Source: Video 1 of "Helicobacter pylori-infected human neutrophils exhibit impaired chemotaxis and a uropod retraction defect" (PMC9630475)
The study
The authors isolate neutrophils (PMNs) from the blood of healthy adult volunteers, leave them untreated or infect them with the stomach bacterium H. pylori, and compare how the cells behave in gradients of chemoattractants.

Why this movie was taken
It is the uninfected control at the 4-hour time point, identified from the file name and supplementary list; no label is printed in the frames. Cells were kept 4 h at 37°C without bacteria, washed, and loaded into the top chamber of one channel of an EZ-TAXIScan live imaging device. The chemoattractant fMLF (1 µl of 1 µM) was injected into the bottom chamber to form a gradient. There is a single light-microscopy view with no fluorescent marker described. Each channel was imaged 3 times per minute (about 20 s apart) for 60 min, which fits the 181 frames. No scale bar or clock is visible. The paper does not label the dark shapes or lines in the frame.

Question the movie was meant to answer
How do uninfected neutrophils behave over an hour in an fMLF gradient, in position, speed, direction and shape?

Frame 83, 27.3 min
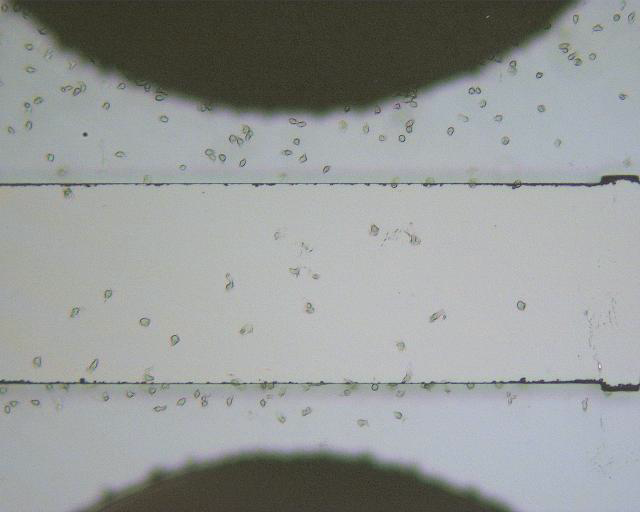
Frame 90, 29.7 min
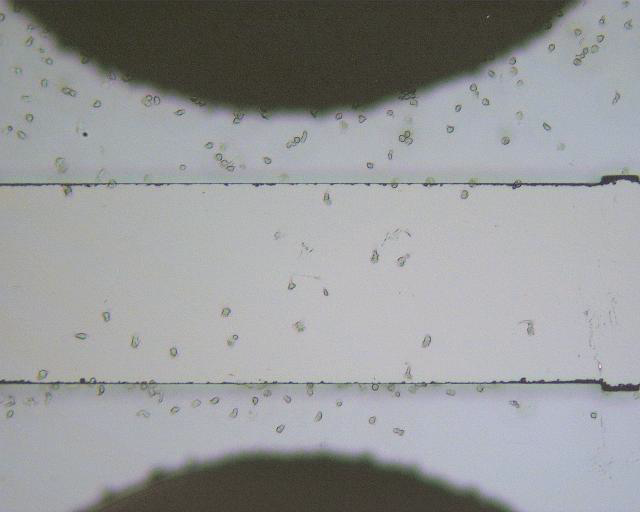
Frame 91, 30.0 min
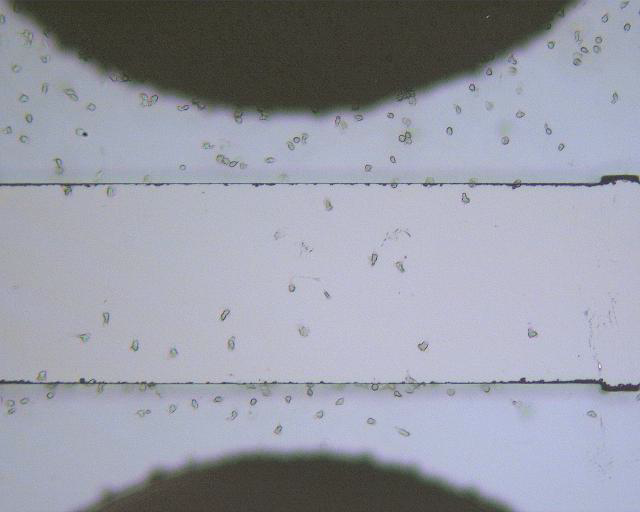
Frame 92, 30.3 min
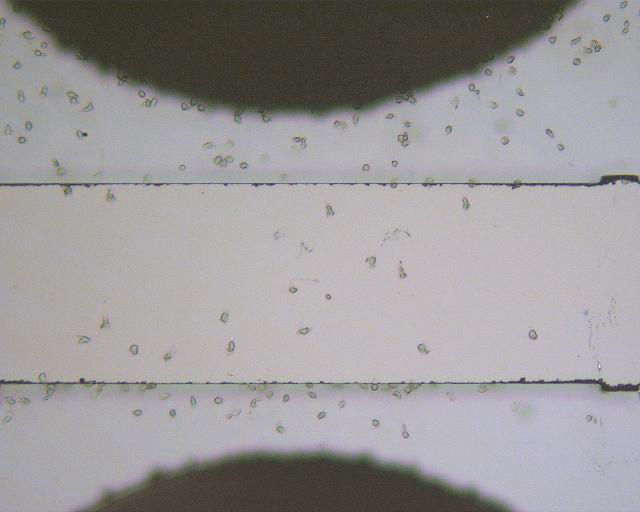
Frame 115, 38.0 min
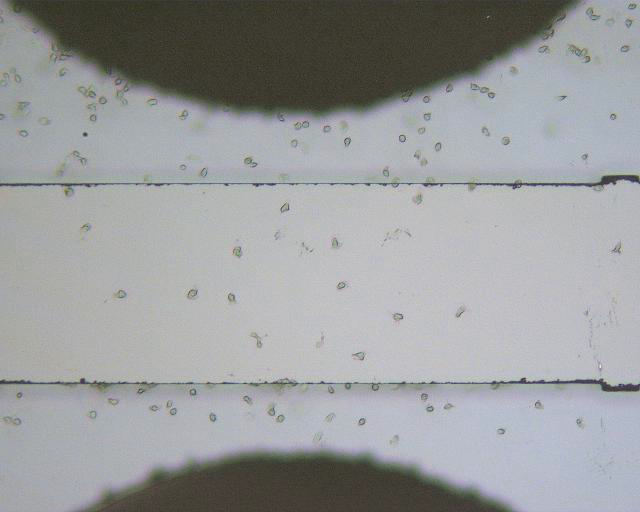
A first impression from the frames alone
One crawling neutrophil is drawn sideways into two unequal motile bodies joined by a long thread. Frames: a cell that entered alone widens at about 26 min, is two bodies by 27.3 min, and from 29 min shows a thin thread between them. Both bodies advance toward fMLF for several minutes, the smaller one a little over half a neighbour's area. Knowledge: neutrophil fragments without a nucleus can chemotax, and Rac-driven fronts compete within one cell. Inference: two fronts persisted at right angles to the gradient and neither was withdrawn, so the cell began to tear into two steerable parts. The background does not mention this for uninfected cells. A hidden second cell is unlikely but not excluded.

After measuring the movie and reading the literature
A crawling human neutrophil tears in two
While crawling toward an attractant, one untreated human neutrophil was pulled sideways into two unequal bodies joined by a thread; both kept crawling the same way, slower than their neighbours, until the thread broke about nine minutes later and the smaller piece crawled on alone for about six minutes before losing direction.

What is untested comes first. There is no nuclear or actin marker and no buffer-only movie, so neither a contest between two fronts, nor a nucleus-free piece, nor gradient sensing by that piece is shown. What is shown is one complete event, in 1 cell, in a movie with 46-51 tracked mid-terrace crossings.

A crawling neutrophil normally keeps one front. Here a single cell of ordinary size reaches a patch of old flecks. At about 26 min it widens across the gradient, becomes two lobes, and by 28 min is two bodies joined by a thread, about three times a normal cell's length. The right body is about half a cell. Both crawl toward fMLF, the smaller ahead of its thread, but both are slowed: 23 of 25 neighbours beat the smaller and all 25 beat the larger.

The first reader did not describe the end. At about 35.5 min the thread breaks. The larger body reels in its end and returns to full size, the best argument against two cells stuck together. The small piece advances for about six more minutes, so it was not merely towed, then makes no net progress and fades. Leftover polarity would explain that as well as steering.

Looser cases exist. Three other cells in this movie form two bodies on a thread; one of these appears to rejoin. One look-alike occurs in the 8-hour control, but its parent lay in a cluster and no break was seen. None was confirmed in the infected movie. Under blebbistatin a leading body breaks from a large remnant, and small moving tracks are many, 34 of 250 against 2 of 110 here; lower contrast inflates that count. Weak contraction is therefore a plausible cause, not a demonstrated one. The flecks may have divided the front, though another cell crossed them unharmed.

The paper plots speed and direction for this condition and scores few elongated controls. Its Fig. 7 does show two-fronted dumbbells, but in ROCK-inhibited fixed cells. No tear or moving fragment in untreated cells appears in what was opened. The closest work says neutrophils resolve split fronts without tearing themselves apart; motile anuclear neutrophil bodies are known in lung vessels. What remains new is one filmed exception in an untreated primary cell: a new case of a known kind.

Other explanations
1) Two cells that entered stuck together (0.07). Against: one normal-sized outline before the split; the left body is full size again only after taking in the thread. A very small passenger is not excluded without a nuclear dye.
2) Flecks on the floor split or snagged the front (0.4 as trigger). For: widening begins at the flecks. Against as sole cause: the previous cell crossed the same flecks at frames 62-70 and only stretched at 99; two other Video 1 cases arise away from them.
3) Ordinary long uropod (0.15 as a full account). For: other cells here drag threads and shed tail pieces, and the paper scores a small share of elongated controls. Against for this cell: the thread lies across the gradient and both ends crawl forward.
4) Debris or DNA strand linking two cells (0.03). Against: half-sized body, strand taken into the left body with a gain in size.
5) Duplicate-frame, codec or focus artefact (<0.01): lasts over 60 frames.
6) For the late motion only: leftover polarity or drift rather than chemotaxis of the piece (0.5); not testable here.

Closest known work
PMC9630475 (source, opened): nearest in assay; Fig. 7 two-fronted dumbbells under ROCK inhibitor. Differs: drug-treated, fixed, not shown breaking.
PMC10150694 (passages opened): nearest in idea. HL60 cells with fronts split by channel forks retract one; the authors say neutrophils do so without tearing themselves apart, saw no fragmentation with nocodazole, and cite breaking dendritic cells. What is left as new: one filmed failure of this in an untreated primary neutrophil, with a break and a piece that moves on.
PMC13419584 (passages opened): motile anuclear neutrophil bodies in mouse lung vessels (preprint); linked to confinement and nuclear remodelling, not to tearing between fronts.
PMC4900667 (passages opened): membrane tension limits second fronts. It cites Houk 2012 (PMC3308728, not available), recalled to describe tethered pseudopods: lead only.
PMC3808352 (passages opened): filamin-A-null neutrophils fail to retract tails.
PMC2645504 and PMC4552846 (abstracts only): model of cytofission; microneedle-cut anucleate leukocyte fragments that bleb.
Motile neutrophil cytokineplasts (Malawista) are recalled, not found by search.

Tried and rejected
Claim that the small piece steers as well as a whole cell: rejected after matching neighbours. Claim that it is faster than the big part: true only for frames 88-107; the left centroid then moves 12 px/min against 3.9 px/min for the piece, partly because its outline includes the thread. First Video 1 band was wrong and is replaced. Automated small-body search is not a rate: it missed three of the four Video 1 cases or caught them only in part, and returned some ordinary or long-tailed cells. Video 7 hits viewed were cells lodged on debris or a scratch. Conservation of summed contrast is inexact. No buffer movie, scale bar or nuclear dye. Videos 4, 6 and 8-12 not opened. A check gave no output.

